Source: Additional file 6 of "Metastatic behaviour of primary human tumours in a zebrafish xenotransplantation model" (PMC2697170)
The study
The authors put fluorescently labelled human tumour pieces, dissociated tumour cells or cancer cell lines into zebrafish embryos 2 days after fertilisation, mostly into the yolk, and follow where the cells are over the next days. Homozygous cloche mutants are one of the host types, used to test the role of the host's vessels.

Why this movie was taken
It documents the host fish themselves, control and cloche -/-, at 3 days post fertilisation (1 day post injection). The related experiment injects PaTu-T human pancreatic tumour cells; the caption does not say which cells these fish received. It is a transmitted-light movie (the text refers to DIC microscopy) with no fluorescent marker described; colours are not reporters. Four parts follow one another: control fish, cloche -/- fish, then the area of the blood islands and tail at higher magnification in a control and in a cloche -/- fish. Labels in the frames give the genotype. Described as real time; no clock, frame interval or scale is given.

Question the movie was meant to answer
How do the heart and any movement of blood cells compare between control and cloche -/- fish?

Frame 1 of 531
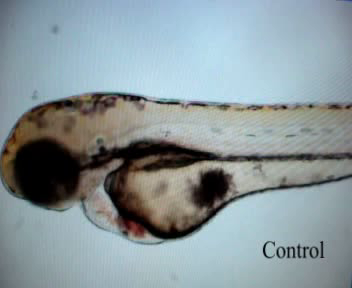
The system is the circulation of a 3-day-old zebrafish larva, here a control. The heart lies in the pericardial cavity between head and yolk. In normal larvae of this age, venous blood crosses the yolk to the inflow tract, then the atrium and ventricle push it through the aortic arches into the dorsal aorta, and it returns from the tail through the caudal and cardinal veins. The erythrocytes come from embryonic blood-forming mesoderm, which also gives rise to endothelium.

The comparison will probe that shared origin. Other work shows that cloche mutants lose most endothelial and blood cells as well as the endocardium, while heart muscle still forms. The mutant can therefore separate a beating pump from a working circulation, which matters if tumour cells need vessels to spread.

This control has made red cells and brought them to the heart: a haemoglobin-coloured pool sits in the pericardial region against the yolk, probably in the atrium or inflow tract, with fainter colour toward the head. The eye and melanophores are well pigmented, and much yolk remains. The dense, ragged mass inside the yolk is probably the implanted cells, though nothing here identifies them. A single frame cannot show beating or flow.

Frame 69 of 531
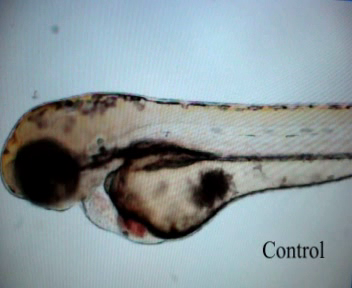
The control's heart is beating regularly and moving blood. The part of the pericardial cavity nearer the head, probably the ventricle, fills with red cells, which gather into a patch and then vanish within a frame or two; it has emptied this way five times so far, once every 13 to 14 frames. Head, yolk and trunk hold still, so this is cardiac motion and not a moving fish.

The two chambers work in alternation. The pool at the yolk, probably the atrium or inflow tract, shrinks as the ventricle fills and grows back when the ventricle pales, as expected if atrial cardiomyocytes contract first and pass blood on, and the atrium refills from the veins while the ventricle ejects. The pool never disappears, so venous return keeps up. Without a clock, the interval cannot be turned into beats per minute.

Blood probably also moves in the trunk: a thin strip between notochord and yolk, where the main axial vessels run, keeps changing while the tissue around it does not. Its direction cannot be read at this magnification. The dense mass in the yolk does not change, as expected over so short a time.

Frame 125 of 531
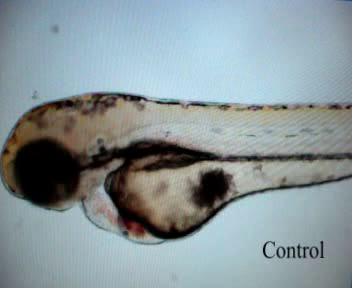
The control's heart keeps its rhythm: the probable ventricle fills and empties four more times, still once every 13 to 14 frames, which points to sustained pumping rather than a single disturbance. Within a beat, red cells first stretch as a band from the pool at the yolk toward the head, then gather into a compact patch, then fade abruptly, leaving only a thin scatter before the next filling. The present frame shows a new band reaching almost to the pool.

That order fits blood passing from atrium through the atrioventricular canal as the ventricle fills, followed by ventricular contraction and ejection. The pool supports it: it is smaller while the band and patch are present and broadens for about five frames once the ventricle has emptied, so the atrium refills as the ventricle ejects. The chamber names remain probable, because no wall between them is resolved.

The pool never empties, so venous return keeps pace with output. This is the baseline for cloche: regular contraction with red cells to move.

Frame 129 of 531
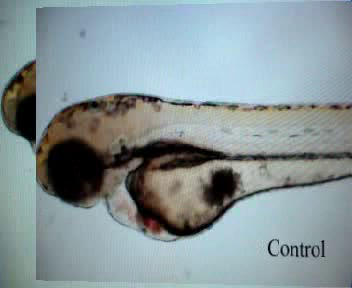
The control's heart is still moving blood as its sequence ends. The fish's sideways shift and narrowing come from the edit to the next clip, not from swimming or a change in body shape. Over these closely spaced moments, the band of red cells nearer the head becomes paler and more diffuse, while the pool against the yolk looks more compact and intense. This would fit blood being redistributed between the probable ventricle and atrium within part of a beat, but the change is small and the edit distorts the outlines, so I would not assign it to systole or diastole.

A second larva is just coming into view, presumably the cloche -/- fish, though its label is not yet visible. Its eye and head are already pigmented, so its retinal pigment epithelium and pigment cells have differentiated. Its heart and blood are still hidden, so the comparison has not begun.

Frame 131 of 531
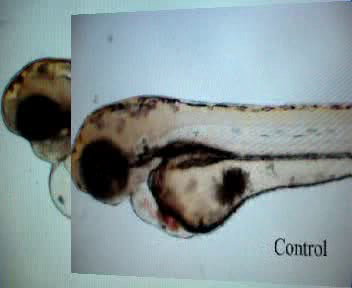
The second larva, presumably cloche -/-, now reveals the front of its pericardial cavity, and the exposed part holds clear fluid with no haemoglobin colour. Its thin wall bulges out below the head. In other work, cloche mutants develop pericardial oedema, probably because fluid is poorly returned and drained without a working circulation, so a swollen sac would fit. Much of the cavity and the heart are still hidden, though, so neither swelling nor lack of red cells is established yet. The small dark spot at the sac is probably a melanophore on or near its wall rather than blood.

The control's red cells nearer the head look streakier and more distinct again, and the pool at the yolk appears more drawn out, which is compatible with continued beating. The edit is still distorting this clip, so these small differences add nothing firm about the phase of the beat.

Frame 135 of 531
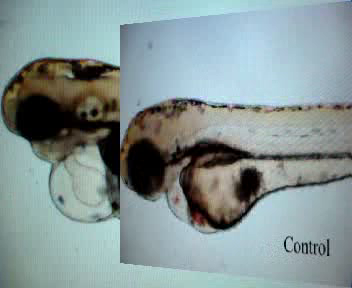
The presumed cloche -/- larva has a swollen pericardial cavity, now mostly in view: clear fluid balloons it to wider than the eye, whereas the control's sac fits closely between head and yolk. This strengthens the earlier suggestion of oedema, probably from fluid building up without effective circulation and drainage.

Within the fluid lies a pale, thin-walled, rounded sac narrowing toward the head. It is probably the heart, with the broad part likely a distended atrium. Unlike the control's heart, it contains no visible haemoglobin colour, as expected if few or no red cells formed. Myocardium can build such a chamber without endocardium, but that lining is not resolvable here. Beating cannot yet be judged. The ear, with two otoliths, has formed, so development has not failed generally.

In the control, red cells nearer the head go from streaks, through a diffuse patch, to a compact spot that then persists, compatible with a contracting or emptied ventricle.

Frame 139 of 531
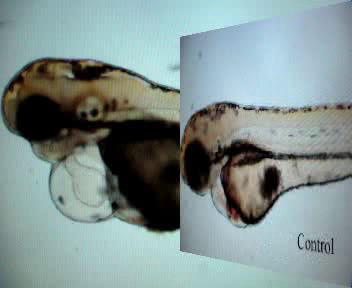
The presumed cloche -/- heart shows no visible contraction over this short interval: the pale sac and the narrower part toward the head keep the same outline in the swollen pericardial cavity. That is not evidence of arrest, because this clip may be held still during the edit. The heart also remains free of haemoglobin colour, now alongside a more exposed yolk, so no red-cell pool like the control's has appeared at the yolk-heart boundary. A faint warm tint along the lower yolk edge could be a few blood cells, but light passing through thick yolk could also produce it. The yolk is much more opaque than the control's, which could hide blood and does not by itself show tissue damage.

In the control, the compact spot of red cells nearer the head fades to faint traces while the pool at the yolk persists. This is compatible with ventricular emptying, though dispersal out of focus would look similar.

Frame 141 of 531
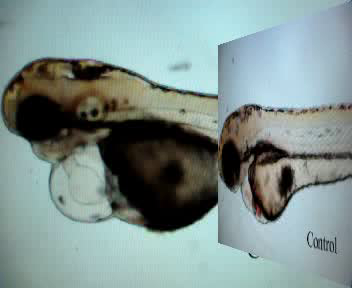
The presumed cloche -/- heart gives its first hint of movement. The broad pale sac, probably the atrium, keeps its outline at first and then looks rounder, its wall lying slightly farther out into the pericardial fluid. That would fit the chamber filling, or the start of a beat in which the free wall is pushed outward, and either way would mean the myocardium can change shape with no visible red cells inside. The shift is small and the wall is faint, so compression could add to it. The previous stillness therefore says even less about arrest.

More of the yolk is now exposed, and it holds a compact dark mass, much like the control's. It is probably the implant, although nothing identifies the cells. No haemoglobin-coloured pool has appeared at the yolk-heart boundary.

In the control, the pool at the yolk persists with only faint colour toward the head, so nothing further about its beat can be read.

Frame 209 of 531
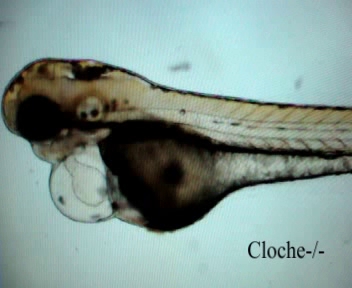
The cloche -/- heart, its genotype now confirmed by the label, is beating regularly without red cells to move. While head, yolk and trunk stay still, the heart spends most of its time at rest, with a round sac, and contracts once every 19 frames. Each beat has the same two steps: for three to four frames the sac's yolk-side wall draws inward while the slender part toward the head widens, and then for two frames the sac rounds up and the slender part narrows. That fits atrial contraction filling the ventricle, followed by ventricular contraction, so conduction between chambers probably works. Cardiomyocytes can do this without blood or, from other work on cloche, endocardium.

The interval is longer than the control's 13 to 14 frames. If both clips play at the same speed, the mutant beats about 28% less often, though one fish of each type, under unknown conditions, cannot tie that to genotype.

No haemoglobin colour enters either part, so contraction is uncoupled from visible blood transport. The warm tint at the front of the yolk stays put, and the axial strip that flickered in the control's trunk is quiet here. The pericardial swelling persists.

The trunk has orderly muscle segments and a notochord, so the defect is not a general failure of mesoderm.

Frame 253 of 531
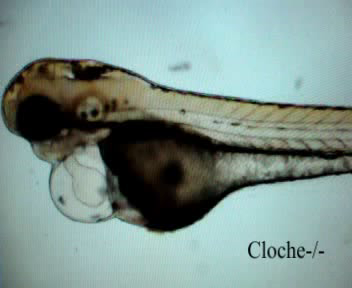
The cloche -/- heart keeps beating without red cells, and with unchanged timing: two more beats pass, again 19 frames apart, so this is sustained rhythmic contraction. In each, the notch between the broad sac, probably the atrium, and the slender part toward the head smooths out as the sac's free wall becomes one continuous slope; the notch then returns deeper than before as the sac rounds, and settles to its resting form. The outer pericardial wall and the yolk stay still, so the heart wall itself is moving.

The notch probably marks the atrioventricular junction. It disappears while the sac narrows and the slender part widens, as expected when the atrium contracts into a relaxed ventricle, and it is deepest when the slender part narrows in turn. The long pause after each beat shows that the two chambers are driven as one cycle, probably from a single pacemaker at the inflow end.

The chambers probably shift clear fluid between them, but without cells neither forward flow nor backflow can be judged, and contraction strength is not measured by a wall outline alone. The pericardial swelling is unchanged, and the warm tint at the front of the yolk still does not move with the beat, which weakens the idea of circulating blood there.

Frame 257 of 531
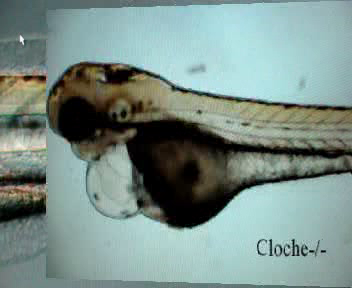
The cloche -/- heart is still beating as its sequence ends. The notch between the broad sac and the slender part toward the head is clear at first, then flattens as the sac's free wall becomes straighter and steeper, about 19 frames after the previous beat. The edit narrows the whole fish, so I would not read the sac's smaller width as contraction. No haemoglobin colour enters the heart, and the pericardial swelling persists.

A magnified stretch of tail is coming into view, presumably the control, although it is not yet labelled. It has fin fold above and below, segmented muscle and pigmented dorsal and ventral edges. A reddish band lies beneath the trunk; it is probably the end of the yolk extension or the hindgut, which lie under the trunk in front of the vent, rather than blood. The axial vessels should run above it, just below the notochord. So little tail has been exposed, and so briefly, that flow cannot be judged yet.

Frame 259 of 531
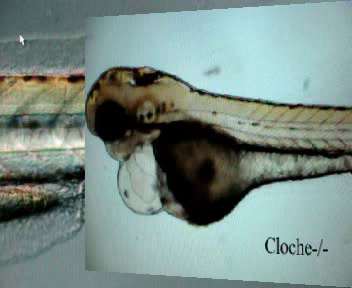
The cloche -/- heart is still changing shape without red cells. A faint line now crosses between the slender part toward the head and the broad sac, and the sac's far end looks more drawn out, with its free wall flattened much as in earlier beats. That line may mark the atrioventricular junction. The edit is compressing the fish, so the exact phase of this beat stays uncertain. No haemoglobin colour enters the heart.

The tail, presumably the control's, already has moving blood. A thin strip just below the notochord changes from frame to frame about five times as much as the notochord itself, and a second strip does the same farther ventrally, above the tapering structure beneath the trunk. Their places fit the dorsal aorta and the posterior cardinal vein. Muscle and notochord hold still, so the tissue is not shifting. Too few frames have passed to read direction.

The tapering structure narrows toward a gap in the ventral fin fold, probably the vent, which supports its being yolk extension or hindgut. The blood-island region should lie farther tailward, still hidden.

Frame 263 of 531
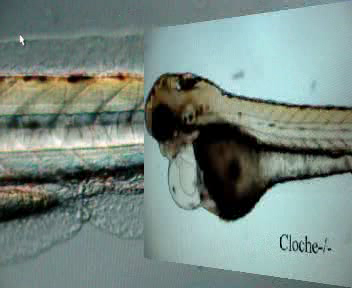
The cloche -/- heart is still beating, with no red cells inside it. The wall of the broad sac, probably the atrium, starts as a straight slope, develops a rounded shoulder where it meets the slender part toward the head, then becomes a longer, smoother outline. The edit squeezes the whole fish steadily in one direction, so it could narrow the sac but should not make a shoulder appear and then smooth out. The sequence matches earlier beats: sac contracting, sac rounding up as the slender part narrows, then rest.

In the tail, presumably the control's, the tapering reddish structure ends at a notch with fin fold on both sides. This supports the vent, with gut and yolk extension in front of it. Just behind it, coarse-textured tissue lies beneath the dark ventral line of the trunk. In other work, the caudal vein plexus and its blood-forming tissue begin here, so this is probably the front of the blood-island region. Blood keeps moving in the strip below the notochord, probably the aorta, and in the venous strip in front of the vent, while the muscle beside them stays still.

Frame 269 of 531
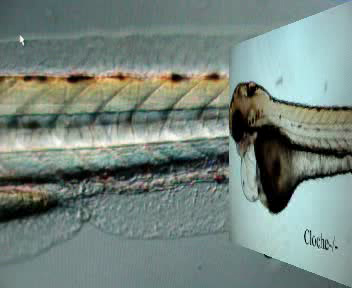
The tail, presumably the control's, now shows the tissue where a larva of this age keeps blood cells close to its veins, and blood is moving through it. Behind the vent, the coarse tissue seen earlier continues as a narrow granular band between the dark ventral line of the trunk and the smoother fin fold. This supports its being the blood-island region, which in other work becomes a venous plexus with blood-forming cells lodged among its channels.

The grain of this band changes from frame to frame more than ten times as much as the fin fold beside it, while muscle boundaries and vent stay still. Compression would disturb both alike, so blood cells passing through a vein are the better explanation. The strip below the notochord, probably the aorta, also keeps changing, so outward and return vessels both appear to be carrying blood. The stretch is still too short to read direction.

Reddish specks lie along the band, with a darker red spot in the newly uncovered part that does not move.

The cloche -/- heart remains free of haemoglobin colour. It is now too squeezed by the edit to judge its beat.

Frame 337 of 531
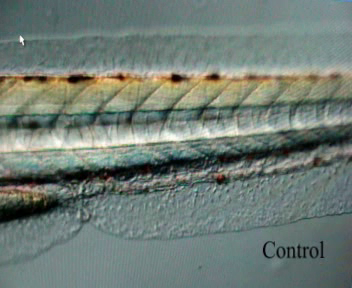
The control, its genotype now confirmed by the label, is circulating blood through its tail in a closed loop. Two continuous lines of movement run the length of the tail: a thin one just below the notochord, the dorsal aorta and caudal artery, and a broader one along the blood-island band behind the vent, the caudal vein or its plexus. Muscle boundaries, vent and fin fold beside them stay still.

The pattern of cells moves in opposite directions in the two lines, toward the tail tip in the artery and back toward the head in the vein. That is the expected circuit: blood pumped by the heart leaves along the aorta, turns in the tail and returns ventrally. Individual cells blur into a stream, and the camera image renews only about every three frames, so the directions come from the shift of the whole pattern and are firmer for the vein than for the artery.

A darker red spot on the band stays fixed, as does a browner one farther tailward, and the stream shows gaps at both. They are more likely pigment cells lying over the vein than circulating blood. This steady two-way flow is the baseline for judging the cloche -/- tail.

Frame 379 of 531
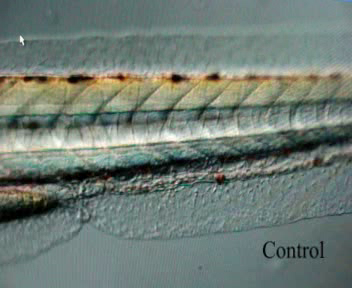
Blood keeps flowing through the control's tail without draining or piling up, so venous return matches arterial supply while the heart beats. In the vein the cell pattern moves headward by about a third of a muscle segment each time the camera image renews, roughly every three frames; in the artery the shift is tailward and about a quarter of a segment, less reliably read.

Blood also crosses between muscle segments. Faint moving tracks climb from the artery along several segment boundaries and join a line near the dorsal edge of the trunk, where the intersegmental vessels and the dorsal longitudinal vessel should be. Only some carry cells at this moment, which is common while this network is young.

The venous stream lies in the ventral part of the blood-island band, next to the fin fold; the coarse grain just above, under the dark ventral line of the trunk, hardly changes. Other work finds that the ventral plexus capillaries merge into a single caudal vein by about 60 hours (PMC8318303), so this is probably that vein, with stationary stromal or blood-forming cells above it.

The darker red spot has still not moved, so it is a pigment cell or a lodged cell, not circulating blood.

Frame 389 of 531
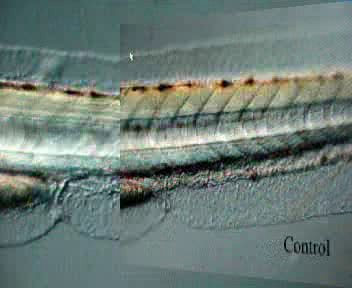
The second tail, presumably from the cloche -/- larva though still unlabelled, has built its axis, gut outlet and fins, but the tissue just behind its vent looks different from the control's. There, under the trunk, lies a pale, loose network of coarse outlines grading into fin fold, without the compact granular band and reddish specks seen in the control. This would fit a blood-island region with few blood cells and no proper venous plexus, leaving mainly loose mesenchyme. Only its front edge is exposed, however, and focus may differ, so absence is not established, and no moving cells can be followed.

A pale, double-edged tube descends from beneath the trunk to the ventral notch, probably the end of the hindgut or pronephric duct reaching the vent. Muscle and notochord have formed, supporting a selective defect.

In the control, the edit is narrowing the tail, so its shifting grain adds nothing about flow. The darker red spot keeps its place relative to the tissue.

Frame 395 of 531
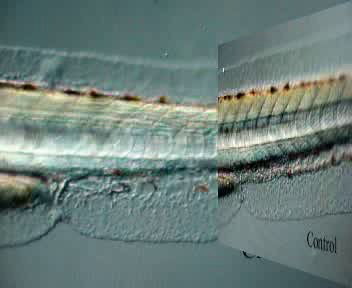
The cloche -/- larva, still unlabelled, lacks the control's continuous granular band along the exposed part of its blood-island region. Loose tissue extends tailward below the trunk, with separate coarse outlines and a rounded clear space where the control has a stream of cells. This strengthens the earlier suggestion of sparse blood cells and a poorly formed plexus, since more than the front edge is now exposed. The clear space could be a gap in the mesenchyme or a swollen remnant of a vessel; no wall lining is resolved.

A little red is present: a small spot at the ventral edge of the trunk and a reddish-brown patch farther tailward have just been uncovered. A weak cloche allele keeps red cells stranded beneath the aorta, while a stronger one has almost none (PMC3223178), so the patch could be a stranded cluster, but a pigment cell is equally possible.

The exposed outlines keep their places, although so few frames cannot establish absence of flow. Large notochord cells are visible, so axial development has proceeded.

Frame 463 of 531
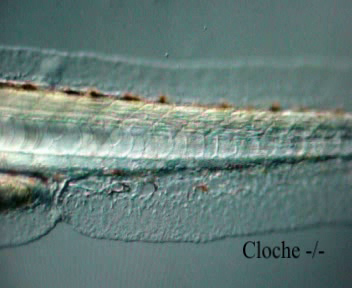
The cloche -/- larva, its genotype now confirmed by the label, shows no moving blood cells in its tail. In the control, movement traced an artery below the notochord, a ventral vein and some intersegmental vessels; here none of those paths changes any more than the muscle or fin fold around it. The coarse outlines behind the vent, the rounded clear space and the loose tissue farther tailward all keep their places. The compact granular band is missing along the whole exposed tail, which strengthens the case for few blood cells and a poorly formed venous plexus, as expected if the shared blood and endothelial lineage failed.

The reddish-brown patch, now fully exposed, stays fixed and has short, uneven arms, which favours a pigment cell over stranded erythrocytes without excluding them.

Together with the beating heart seen earlier, this fits a pump without a working blood-cell circulation. Cell-free fluid could still move unseen, and vessel walls are unresolved, so missing cells and missing vessels cannot be told apart here.

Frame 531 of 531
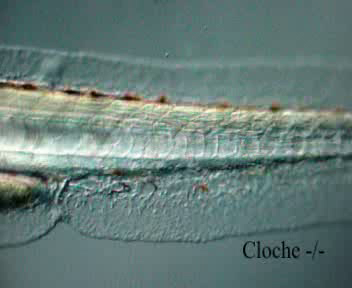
The cloche -/- tail still moves no visible blood cells up to the end of the movie. The outlines behind the vent, the rounded clear space and the small reddish spots all stay in place, for longer than the whole labelled stretch in which the control's blood streamed continuously. The fish as a whole drifts very slightly, muscle, notochord and fin together, so the clip is running live and the stillness belongs to the tissue. The slight softening in the last frame is compression, not a tissue change.

Such lasting stillness rules out a mere gap between passing cells. It fits a tail with few blood cells and no working plexus to carry them, although unseen plasma flow remains possible.

Taken together, the control's heart moves red cells, which travel out along the aorta and return through the caudal vein, while the mutant's heart beats without visible red cells and its tail shows none moving. If that holds beyond these few fish, tumour cells spreading in cloche hosts would probably need a route other than blood flow, such as migration through tissue; no spread is shown here.

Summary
In a 3-day-old zebrafish larva, heart muscle pumps blood only if blood cells and vessels have formed alongside it. Other work shows that cloche mutants lose most endothelium, endocardium and blood cells (PMC3223178).

In the control (frames 1-129), the probable ventricle fills with red cells and empties once every 13-14 frames, while the haemoglobin-coloured pool at the yolk, probably the atrium, shrinks and regrows in alternation. In cloche -/- (in view from about 131, clearly from 135 to 263), a pale heart without haemoglobin colour beats once every 19 frames inside a swollen pericardial cavity. In each beat the sac narrows first, the slender part toward the head widens, then narrows in turn, which fits atrium before ventricle. Myocardium therefore contracts in a regular cycle without red cells to move.

In the control tail (about 257-379), blood moves tailward in the artery below the notochord, headward in the caudal vein behind the vent, and through some intersegmental vessels. The cloche -/- tail (389-531) lacks the compact blood-island band, and nothing moves along any of these paths. Muscle, notochord, eye and ear have formed, so the defect is selective.

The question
Both hearts beat, but only the control's visibly moves red cells. The control heart fills and empties with them about nine times in frames 1-125; the mutant heart beats without haemoglobin colour, clearly in 152-253. If both clips play at the same speed, the mutant beats about 28% less often. In the tail, the control has continuous two-way flow of blood cells, whereas the mutant shows none, although its clip is running live.

The movie answers most of the question. Rhythm, chamber order and presence or absence of moving blood cells are clear. Beats per minute need a clock, contraction strength is not measured, unseen plasma flow remains possible, and only one larva per genotype appears at each magnification, so the slower beat cannot yet be tied to genotype.

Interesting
1. The mutant's pericardial cavity is swollen with clear fluid (135-257). Failed circulation and drainage probably cause it, since larvae with a non-contracting heart also become oedematous (PMC2564926), but pressure on the heart could also slow or weaken pumping. The swelling is clear; its cause is not. Compare uninjected siblings and silent heart mutants, whose hearts do not beat, and inject dextran tracer to follow fluid.

2. The mutant's main yolk is much darker than the control's (139-257). Slower yolk use without vessels, tissue damage or simple optical thickness could explain it. I am confident of the opacity, not its meaning. Lipid staining and yolk measurements in injected and uninjected siblings would help.

3. The mutant's tail keeps a rounded clear space and a fixed reddish-brown patch (395-531). These could be a vessel remnant and stranded erythrocytes, or a mesenchymal gap and a pigment cell; the patch's uneven arms favour pigment. My confidence is low. Endothelial and erythrocyte reporters, with haemoglobin staining, would distinguish these.

